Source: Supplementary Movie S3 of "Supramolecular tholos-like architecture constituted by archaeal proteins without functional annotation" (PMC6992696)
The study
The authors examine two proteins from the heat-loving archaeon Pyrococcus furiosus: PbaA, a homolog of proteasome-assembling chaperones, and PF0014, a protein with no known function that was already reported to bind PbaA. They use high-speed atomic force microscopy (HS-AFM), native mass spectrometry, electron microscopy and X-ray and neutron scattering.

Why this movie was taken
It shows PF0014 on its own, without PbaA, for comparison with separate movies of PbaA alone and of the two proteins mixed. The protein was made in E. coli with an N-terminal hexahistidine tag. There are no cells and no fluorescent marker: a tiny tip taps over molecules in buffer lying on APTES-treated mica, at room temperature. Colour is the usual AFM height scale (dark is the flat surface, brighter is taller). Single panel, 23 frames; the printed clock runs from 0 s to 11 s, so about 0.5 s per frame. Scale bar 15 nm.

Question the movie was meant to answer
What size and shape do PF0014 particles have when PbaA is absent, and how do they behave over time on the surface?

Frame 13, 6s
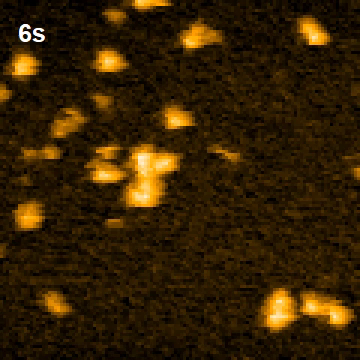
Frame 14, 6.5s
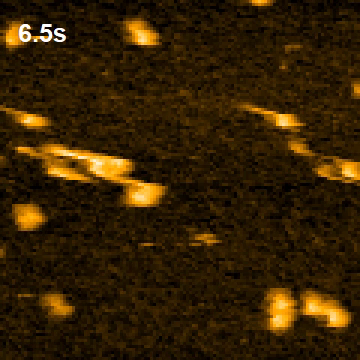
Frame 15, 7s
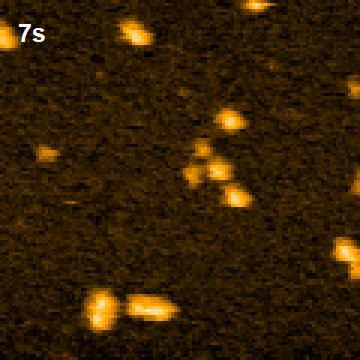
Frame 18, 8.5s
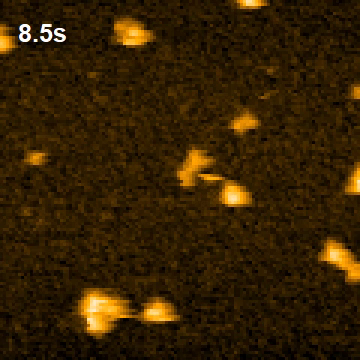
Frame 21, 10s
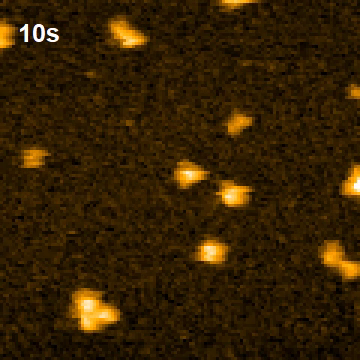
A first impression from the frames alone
One PF0014 lobe appears to pass from one partner to another without clearly leaving the surface. Seen: the neighbour is a partly merged bar at 7 s and then opens into two peaks. Its inner lobe touches the pair by 8 s and lies against it by 8.5 s, while the outer lobe is left separate. Inference: contacts may be exchanged directly, with a new one forming before the old one fully breaks, as expected if several weak sticky faces compete. PF0014 is known to bind PbaA, so a face normally used for PbaA could be satisfied by other PF0014 molecules here. The His-tag, the amine surface or tip pushing could also do this, and identity across 0.5 s gaps is not proven.

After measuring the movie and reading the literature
One protein blob shifts between its surface neighbours
In one event in one film, a small protein blob on an atomic force microscope surface parted from a neighbour on its right and moved close against a pair on its left that it had sat beside since the film began; the film cannot show which contact changed first or whether the scanning tip caused it.

PF0014 is one half of a dumbbell-shaped archaeal complex; alone, the source paper calls it monomeric. The first reader noticed one lobe apparently passing from an outer partner to a touching pair between 7 and 9 s. This is 1 event in the only movie of PF0014 alone. The tests that would decide its cause (faster or gentler scanning, tag removal, mutants, exchange in solution) cannot be run here.

The rearrangement is real. The two-lobed neighbour opens from 4.2 to 6.9 to 8.4 nm and is 11.7 nm apart at 8.5 s. In that frame the inner lobe goes from 9.3 to 5.3 nm from the pair. It stays close to the end. Image shifts do not explain it: the field was moved just before frame 15, and frames 15-19 are aligned.

One part fails. The faint bridge to the pair at 8 s is what two blurred, separate particles give: 0.40 measured, 0.15-0.59 expected. Similar bridges occur in all 14 earlier frames. By the same test the pair contact exceeds blur at 8.5 and 9 s, is borderline at 9.5 and 10 s, and is within blur at 10.5 and 11 s. The inner lobe had stood beside this pair since 0 s, had lost one other partner by frame 3, and gained the outer one only around 6 s. It is a long-term neighbour that shifted about 4 nm, not a newly acquired particle.

Whether it left the surface is inferred. Turnover makes loss plus replacement unlikely if landing is random, an assumption I did not test. Which contact changed first cannot be read: the outer link may still be bridged at 8 s, since 0.76 exceeds the 0.22-0.68 expected, and the switch falls inside one 0.5 s gap. The inner lobe is cut off and displaced mid-scan at 8.5 s, and the outer one is streaked at 9 s. Steps show no fast-axis bias, which argues against simple sweeping but not tip-assisted hopping.

The PbaA-face idea is untested. The paper describes PF0014 as aggregation-prone and models two different contact faces. None of the four other movies contains PF0014 alone.

The source does not discuss this in the passages, Fig. 2 and supplement I read. The kind is known: overlapping authors saw proteasome rings part and re-form on the surface and blamed tip and confinement; Photozipper monomers meet and part; tips break even strong bonds. Verdict: one real, ordinary rearrangement; direct handover is possible but not shown.

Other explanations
These overlap and do not sum to 1.

1. Tip-driven or tip-assisted move (40%, overlaps the best explanation). For: streaks through both moving lobes; published tip disruption. Against: large steps show no fast-axis bias (10 of 34 mainly horizontal, 18 of 34 rightward), and the two lobes went opposite ways. That count does not test force and does not exclude retrace pushing or random kicks.

2. Direct handover, new contact before old breaks (8%). For: at frame 17 the inner-outer saddle is 0.76 at 8.4 nm, above the 0.22-0.68 of independent bumps, so the old contact may still bridge; the frame 18 pair saddle is above its overlay range. Against: no new pair contact is resolved at frame 17, and the switch sits inside one 0.5 s gap.

3. Replacement (about 10%; lower if landing is random): the inner lobe left and another molecule landed. Or the frame 19 lobe is the former outer one, which needs a jump of about 11 nm. Neither is excluded.

4. Competition for the PbaA-binding face (under 5% as a demonstrated cause). No orientation or mutant information. The paper also models a PF0014-PF0014 face, an equally good candidate.

5. His-tag or amine-surface stickiness: compatible, untested.

6. Drift, duplicated frames or splice within frames 15-19: rejected. The one jump is before frame 15.

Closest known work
Nearest opened: PMC5684232 (keyword passages), overlapping authors and method. Alpha7 proteasome rings on the surface separate and reassemble; the authors credit tip disturbance and surface confinement because neutron scattering saw no ring exchange in solution. Same: apparent parting and re-pairing on a surface. Different: large rings, with a solution control.

PMC9359980 (keyword passages): Photozipper monomers of about 5 nm diffuse, collide, dimerise and dissociate under HS-AFM, with lifetimes. Same: small globules meeting and parting. Different: no partner swap in the passages read, and many events.

PMC7496922 (keyword passages): HS-AFM scanning disrupts even streptavidin-biotin. It gives an artefact mechanism, not this protein.

PMC6992696 (source, opened): does not mention it in what I read.

Abstracts only: PMC13062061 and PMC7661507, partner exchange or faster exchange through ternary complexes of disordered proteins in solution; PMC4933968, alphaB-crystallin exchange by freed 'traveling' subunits.

Left as new: only that one PF0014 particle did something of this familiar kind once. No new mechanism.

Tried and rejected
Saddle heights, calibrated with overlays of 74 isolated particles from this movie at near-horizontal angles, rejected a resolved new contact at 8 s; the same test also weakens a claim of firm bonding in frames 22-23. Frame correlation rejected drift or duplicated frames in 15-19. Step directions gave no simple fast-axis sweep. Summed brightness was not used as volume because the colour scale is nonlinear and saturates. A second small cluster in frames 15-23 breaks up with streaks and gave no clean second handover. Not run: a test of arrivals clustering beside particles and a whole-movie handover count; the call budget was nearly spent.

